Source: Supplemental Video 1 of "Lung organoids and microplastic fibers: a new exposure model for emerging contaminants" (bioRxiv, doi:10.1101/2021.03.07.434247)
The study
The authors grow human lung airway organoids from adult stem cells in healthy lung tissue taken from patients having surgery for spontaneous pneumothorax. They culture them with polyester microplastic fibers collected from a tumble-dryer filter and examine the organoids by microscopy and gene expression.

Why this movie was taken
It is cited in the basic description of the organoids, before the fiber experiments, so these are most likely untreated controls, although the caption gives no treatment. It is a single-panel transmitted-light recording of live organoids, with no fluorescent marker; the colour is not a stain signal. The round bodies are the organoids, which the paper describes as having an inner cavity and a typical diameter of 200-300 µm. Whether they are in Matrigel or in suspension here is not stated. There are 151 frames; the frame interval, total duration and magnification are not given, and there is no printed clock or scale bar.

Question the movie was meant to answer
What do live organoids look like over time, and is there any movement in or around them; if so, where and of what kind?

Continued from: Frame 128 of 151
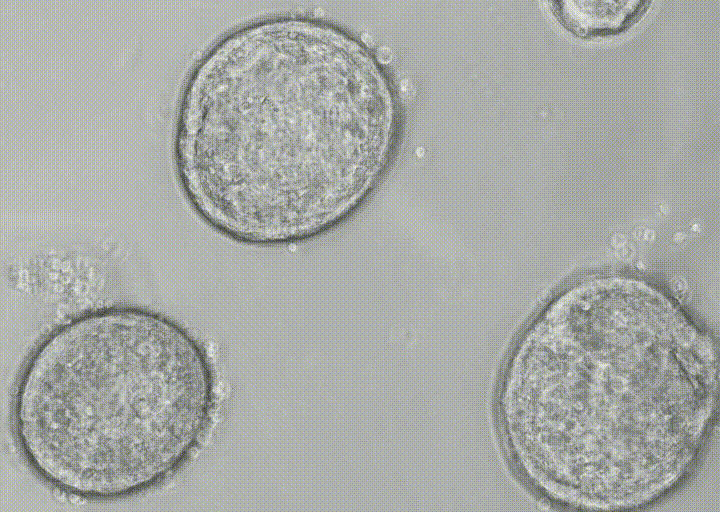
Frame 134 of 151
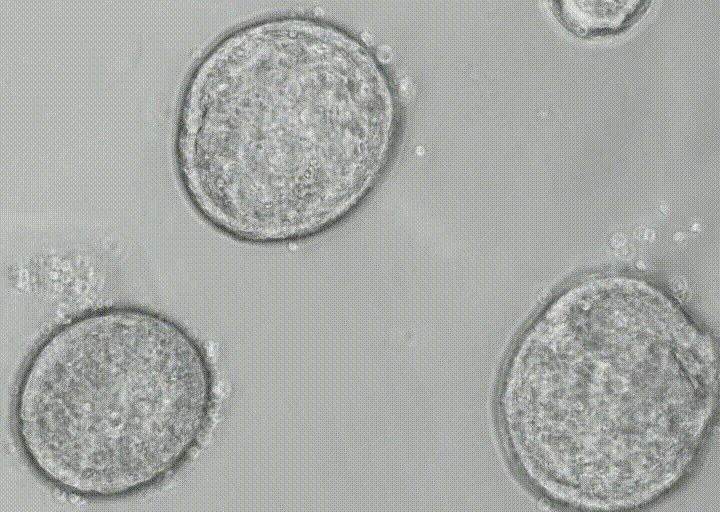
The cohesive mass in the upper organoid brings its main cluster along the bottom and into view low on the side away from the crease, beginning the climb for another turn. The second group shifts further toward the crease and loses definition, as before. The timing again fits a turn of about 70 frames, and the cluster was carried here across the bottom rather than lost, so its identity is well supported.

Two groups keeping their spacing on the path fit one mucus-bound mass under a steady drive, most simply persistent beating of inward-facing cilia.

In the lower-right organoid, the tracked clump reaches the lower part of the lumen on the fold side, close to where a similar clump lay roughly 90 frames earlier; a circuit there may take about that long. The lower-left contents continue their slow clockwise creep. Walls and external bodies hold still.

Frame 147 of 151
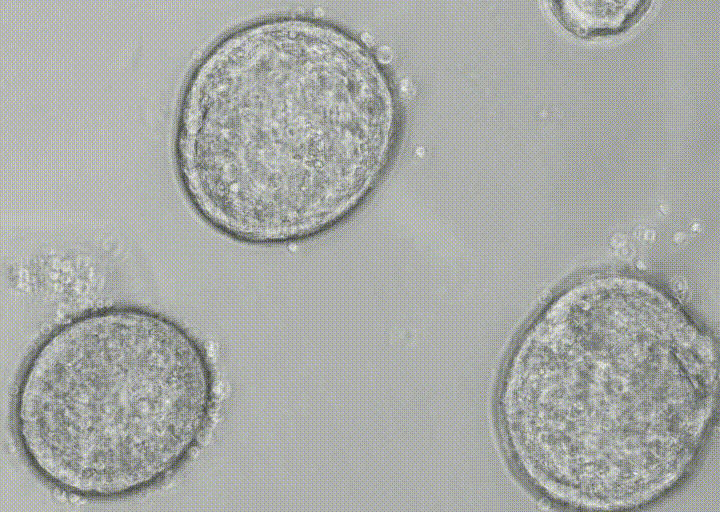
The cohesive mass in the upper organoid lifts its cluster up the side away from the crease for the third time in view. The cluster tightens as it comes into focus, then climbs to just right of centre, where it lay at the start and at frame 74, again with much the same bodies around it. Low on the crease side another group moves down and then across the bottom, the following part of the same mass. The downward, lower and rising legs are thus all in motion together, and the period again comes to about 70 frames.

The mass has now held its arrangement through about two turns, as mucus-bound cells would, and its pace has not obviously changed. That fits persistent beating of inward-facing cilia.

In the lower-right organoid, the clump moves from the fold side along the bottom while other bodies rise on the far side, still clockwise. The lower-left contents creep without completing a turn. The walls and external bodies hold still.

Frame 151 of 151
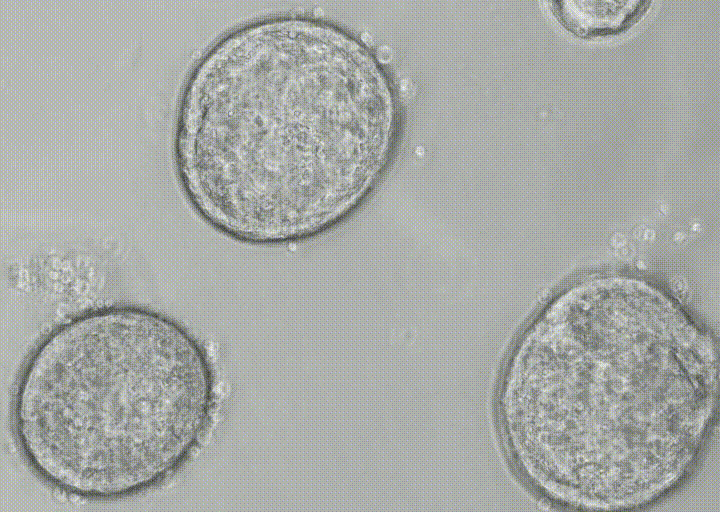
The cohesive mass in the upper organoid is starting its third turn as the movie ends. Its cluster, just right of mid-cavity, drifts up and toward the crease side and loosens, with distinct bodies above and below it as at the start and near frame 74.

Across the movie, the mass completes slightly more than two counterclockwise turns of about 70 frames each, inside a wall that neither rotates nor changes size. Bodies keep their arrangement from turn to turn, so this is probably a plug of shed cells and mucus spinning as a unit, with surrounding fluid following more slowly in the wider gap. The lower-right organoid's debris circulates clockwise, and the lower-left contents only rock and creep. Opposite senses in neighbours make shared convection unlikely and favour a drive within each epithelium, most likely inward-facing cilia, which would imply apical-in polarity. Cilia were never resolved. Bodies outside stay put, giving no sign of external flow, though adhesion or matrix could hold them.

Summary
Airway organoids are hollow epithelial spheres. In other cultures, basal cells give rise to secretory and multiciliated cells, and ion transport fills a sealed cavity. Here the organoids kept their size and place for all 151 frames while their contents moved. In the upper organoid, a rounded mass about half the organoid's width, probably shed cells bound in mucus, spun counterclockwise beside a fixed wall and crease. Its main cluster crossed the top (frames 13-29), sank beside the crease (29-48), crossed the bottom (48-66) and climbed again (66-78). The sequence then repeated (78-147), with a turn of about 70 frames and the bodies returning in the same arrangement. Fluid in the wider gap followed more slowly. In the lower-right organoid, separate bodies circulated clockwise, one clump being followed up one side, over the top and down past the fold (76-134). The lower-left contents rocked and crept slowly, without completing a turn. Beating, inward-facing cilia probably drive these movements: other healthy airway organoids show a spin of luminal mucus attributed to cilia, absent where cilia do not beat [PMC8647008].

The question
The movie answers this largely. Live organoids look like smooth, rounded, stable spheres with a thin-looking wall and granular contents; one has a persistent fold (frames 1 and 151). Movement is inside, not around them: a spinning mass in the upper organoid (compare frames 4, 74 and 145), clockwise circulation in the lower-right one, and slow creep in the lower-left one. The fourth is mostly out of view. Bodies outside stay put, giving no sign of external flow, though matrix or adhesion could hold them. The movie does not resolve cilia or, without a frame interval, give speeds.

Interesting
1. The upper organoid's debris recurs body for body about every 70 frames (frames 32 and 102, for example). The neighbours do not repeat, so this is not a repeated clip. Loose debris would be scrambled by shear, so I am fairly sure the contents turn as one cohesive mass, and less sure that mucus binds it. A mucolytic, or labelled mucus with fast volumetric imaging, would test this.

2. The upper and lower-right contents turn in opposite senses, and the lower-left contents hardly turn at all. This could reflect how each epithelium's cilia became oriented, how many there are, or how much the contents fill the cavity; my confidence is moderate that the drive is local and low on the reason for the difference. High-speed imaging, then acetylated tubulin, FOXJ1 and MUC5AC staining of the same organoids, would separate these. Stopping ciliary beating should stop the spin.

3. The mass sits off-centre toward the crease, and bodies in the wider gap move at roughly a third of the speed of its edge. Cilia may therefore push mainly where the mass lies against the wall; my confidence is low, since depth differences could mimic this. Beads injected into the lumen, imaged in three dimensions with the cilia, would show where the drive acts.

